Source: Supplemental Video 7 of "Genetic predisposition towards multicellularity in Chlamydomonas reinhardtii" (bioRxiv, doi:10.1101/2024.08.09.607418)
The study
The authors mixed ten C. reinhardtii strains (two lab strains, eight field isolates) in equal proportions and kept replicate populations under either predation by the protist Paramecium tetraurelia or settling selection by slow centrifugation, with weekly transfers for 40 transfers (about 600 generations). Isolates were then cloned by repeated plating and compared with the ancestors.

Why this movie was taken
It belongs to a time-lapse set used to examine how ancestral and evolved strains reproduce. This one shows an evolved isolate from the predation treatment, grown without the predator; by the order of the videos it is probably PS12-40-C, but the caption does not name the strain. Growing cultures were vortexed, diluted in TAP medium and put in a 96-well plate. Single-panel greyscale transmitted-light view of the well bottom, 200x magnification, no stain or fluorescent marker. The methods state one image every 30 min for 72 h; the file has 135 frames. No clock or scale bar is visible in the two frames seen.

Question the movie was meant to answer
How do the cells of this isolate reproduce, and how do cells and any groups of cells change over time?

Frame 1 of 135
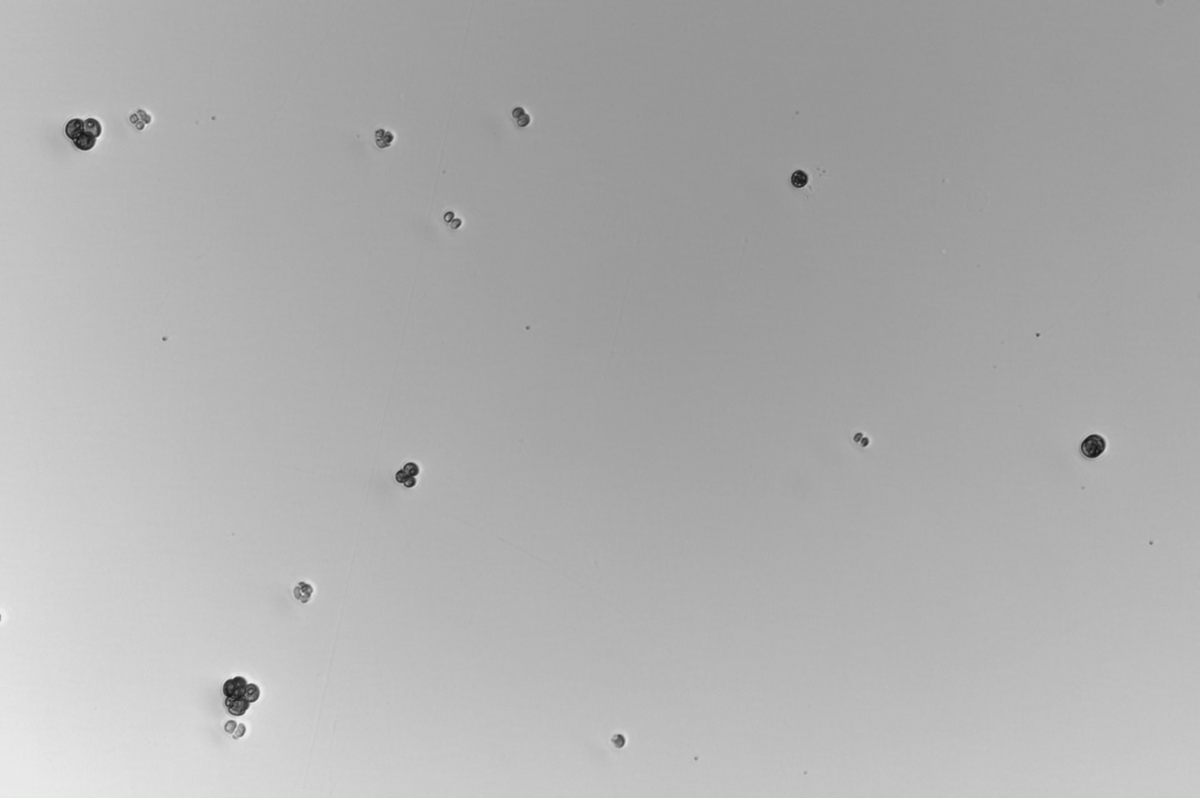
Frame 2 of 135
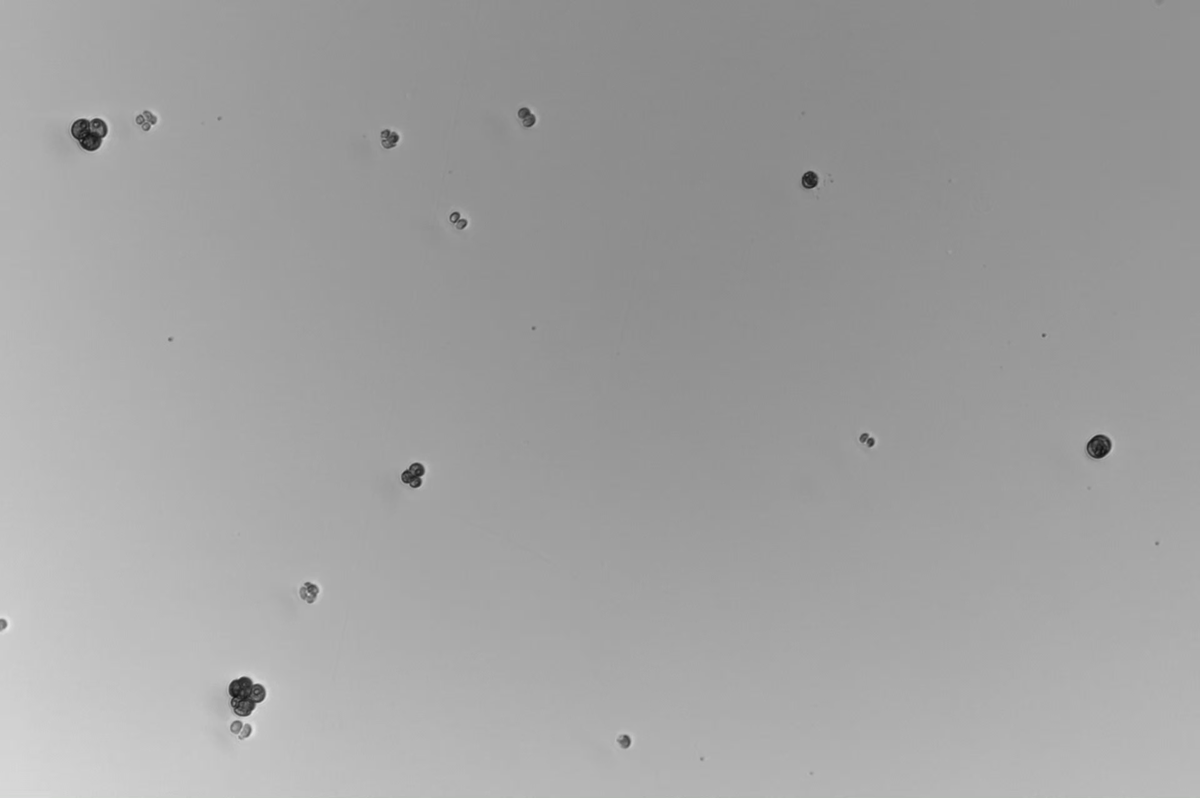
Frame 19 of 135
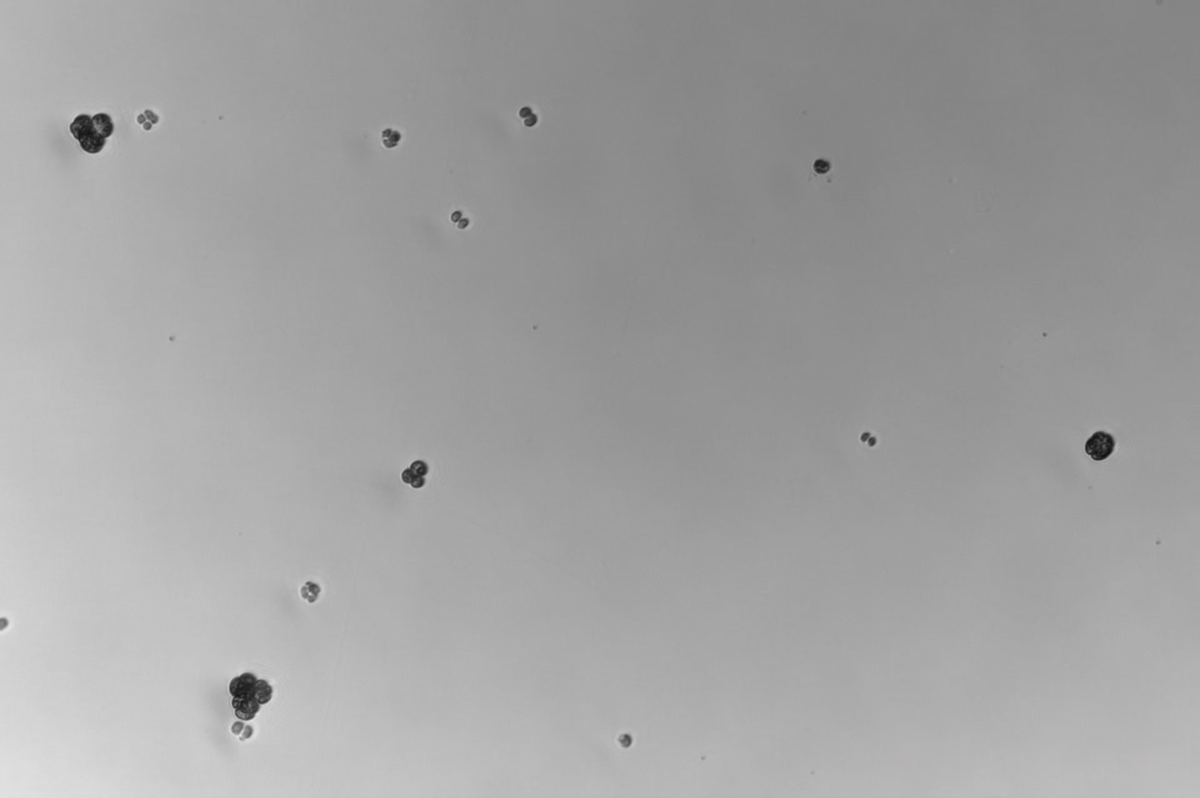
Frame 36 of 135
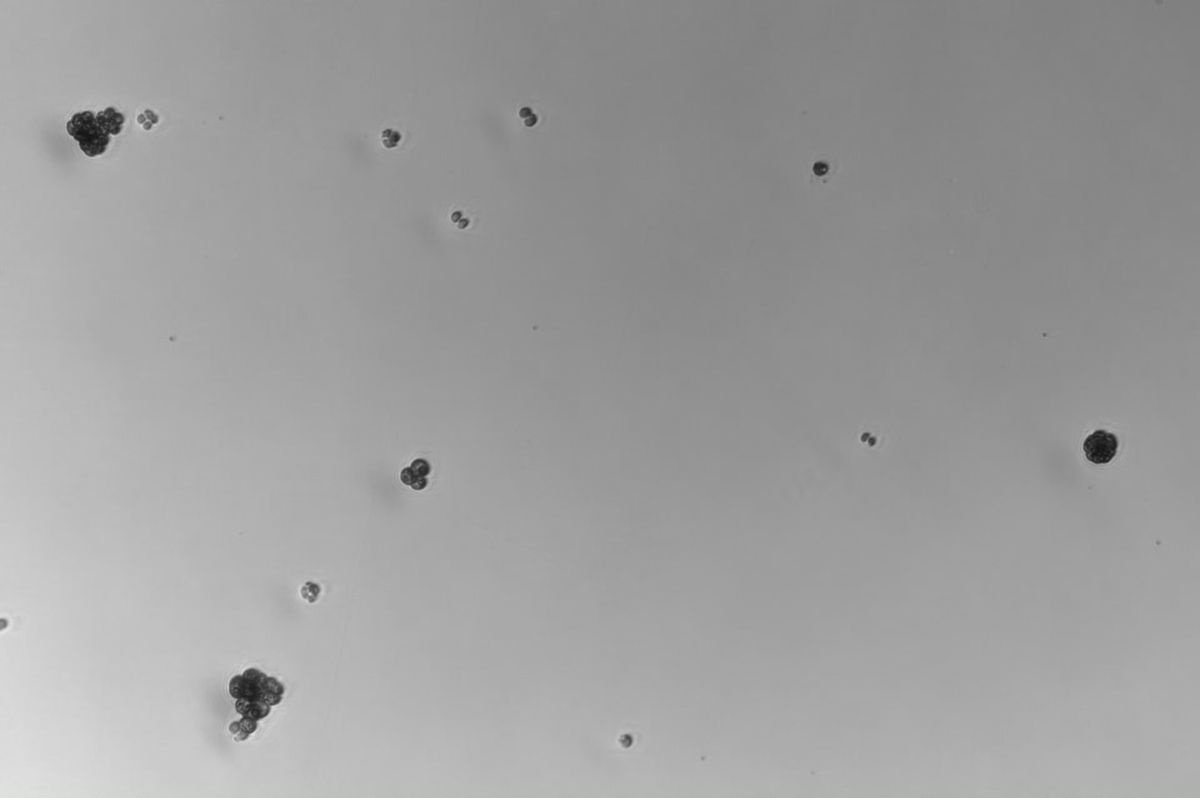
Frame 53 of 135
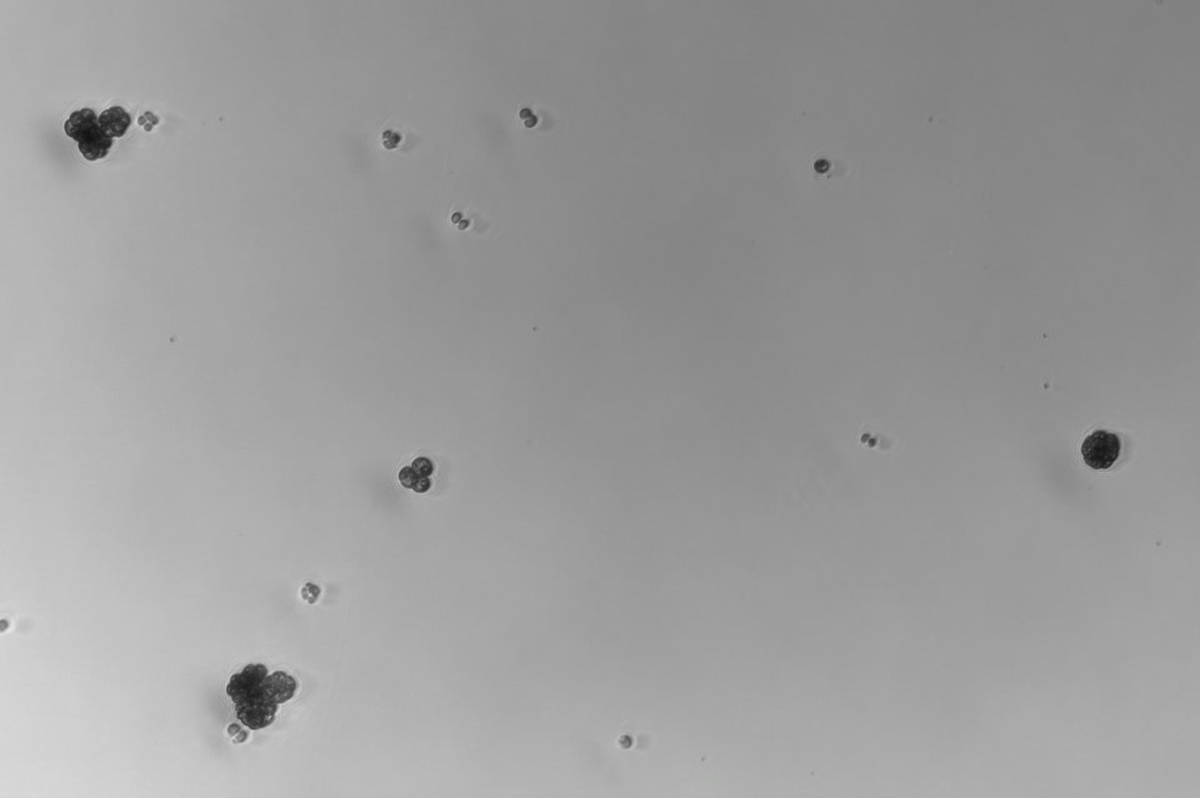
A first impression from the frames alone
Release is not tied to daughter size or to one cell cycle: some sisters stay joined through a whole second fission, others separate before it. Seen: both large clusters start as large dense cells already attached. These cells divide in place, and their families stay joined for roughly two days more. The lone cell's family instead grows to roughly the mother's starting size and separates from about frame 108, with no clear second fission in it by frame 135. Inference: the starting clusters are probably unreleased sisters that re-entered fission while attached. Group size may therefore be set by a race between link failure and the next fission. If fission wins, families nest into a larger group; if release wins, the group resets to single cells. One clone could then produce both small and multi-family groups without any aggregation, which the background does not spell out.

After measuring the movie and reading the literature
Algal sisters stay joined until nearly mother-sized
In one evolved algal clone, the 16 daughters of a single cell stayed packed together for about 43 hours and came apart only when each was about as wide as their mother had been at the start, and none of the families followed from its own division was seen to divide again before coming apart.

The key test cannot be run on this movie: no founder is followed through two fissions. In at least 5 families whose fission and separation are both on film, 0 completed a second fission while joined. That some sisters stay joined through a second fission is therefore inferred from groups already attached at frame 1.

Chlamydomonas normally grows, divides several times inside the mother wall and soon lets its daughters go. Here release is late. The lone cell cleaves at frames 17-20 and makes a packed family, counted as 16. Its outline loosens from 104-108, 84-90 frames later, about 43 h at the stated interval. Four clear daughters are then 20-22 px wide, against 21 px for the mother at frame 1 and 25 px just before she divided.

The first reader contrasted this family with the two large clusters. That fails: their cells divide at about 16-40 and their families begin to come apart at about 108-110, although a dark lower mass is still compact at 135. In the upper cluster two cells are cleaving by 130-132; one was already free, the other is unresolved.

The best case for joined division is the central trio: 13-15 px and joined at frame 1, 20-22 px at frame 54, and 3 of 3 cells divide attached. Whether they are sisters is not seen, and their fissions are spread over more than 20 frames. Video 6 has a group that becomes a chain of attached rosettes and another that sheds single cells; Video 5 also divides attached and then sheds; Video 2 does not shed. The ancestor is a poor control, with one family joined for about 39 frames.

Seven cells measured shortly before fission were 21-25 px, close to the size at separation. But free daughters of 23-26 px had not divided by 135, while two attached trio cells divided at 21 px, so a common size trigger is not supported. Size at separation was measured in one family only, so 'not tied to size' is untested. The race idea, its link (wall or matrix) and any effect on group size are untested too.

The source paper states clonal growth over several divisions within clusters and plots a broad spread of sizes, not release timing. Herron et al. 2019 describe a strain that usually releases single cells yet sometimes keeps dividing cells in parental matrix. What is left is a delay and a daughter size for one isolate: a new case of a known kind.

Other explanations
(1) Phase and censoring: groups differ in stage at frame 1, all families separate late after fission, and the central trio (only 45-80 frames since fission at 135) would have separated if filmed longer. This accounts for the lone-versus-large-cluster contrast (0.8); it does not account for trio cells dividing while attached. (2) Families hatch but stay touching through matrix or lack of motility on an undisturbed well bottom, so touching is read as joined. For: freed cells stay beside their group in Videos 5-7; one Video 6 trio is round cells merely in contact. Against: other Video 6 groups are pressed and faceted. 0.4 for the trio. (3) Unrelated cells stuck together before plating. Not excluded; near-synchronous fission in the upper three cells argues against, but the central trio divides over more than 20 frames, which weakens that argument there. 0.15. (4) The lone cell is a hidden stacked group: single outline and one cleavage series at 17-20 argue against, 0.1. (5) Plate light or nutrient state altering hatching: untestable here.

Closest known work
Nearest, opened: PMC6382799, Herron et al. 2019, same alga and predator, 72 h time-lapse. Strain B2-01 ordinarily releases single-celled propagules, but in some clusters separated cells stay in parental matrix and continue to grow and divide; B2-11, B2-03, B2-04 stay within the mother wall and release multicelled propagules; propagule sizes plotted. Same: both outcomes in one clone, larger groups by retention. Differs: B5-05 also ensnares swimmers. What is left as new: a delay (84-90 frames) and daughter width (20-22 px) at separation for one family of this isolate; neither was seen in the passages I read. Also opened: PMC10250200, groups of several palmelloids held by matrix in green algae, population counts, no lineages. Not opened (search results only): PMC5718564 fragmentation theory; PMC11638089 hatching proteases and PMC4841777 mother size and division number.

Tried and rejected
First reader's contrast between large clusters and lone cell: rejected, same separation window. My own earlier reading that fission-first is shown by the trio: narrowed to inferred, since its earlier fission is off film. A shared size trigger: not supported, free daughters of 23-26 px did not divide while two attached cells did at 21. Static notches as second cleavage: rejected. Ancestor as clean negative: rejected. Watershed splitting called the trio one cell and was replaced by circle fits, which also gave false circles in crowded areas. Phase-correlation drift gave implausible shifts, discarded. Crops in checks and parts of 16 missed their targets. The pale group beside the upper cluster does not grow (269 to 265 px area, frames 1-16) and was left out.

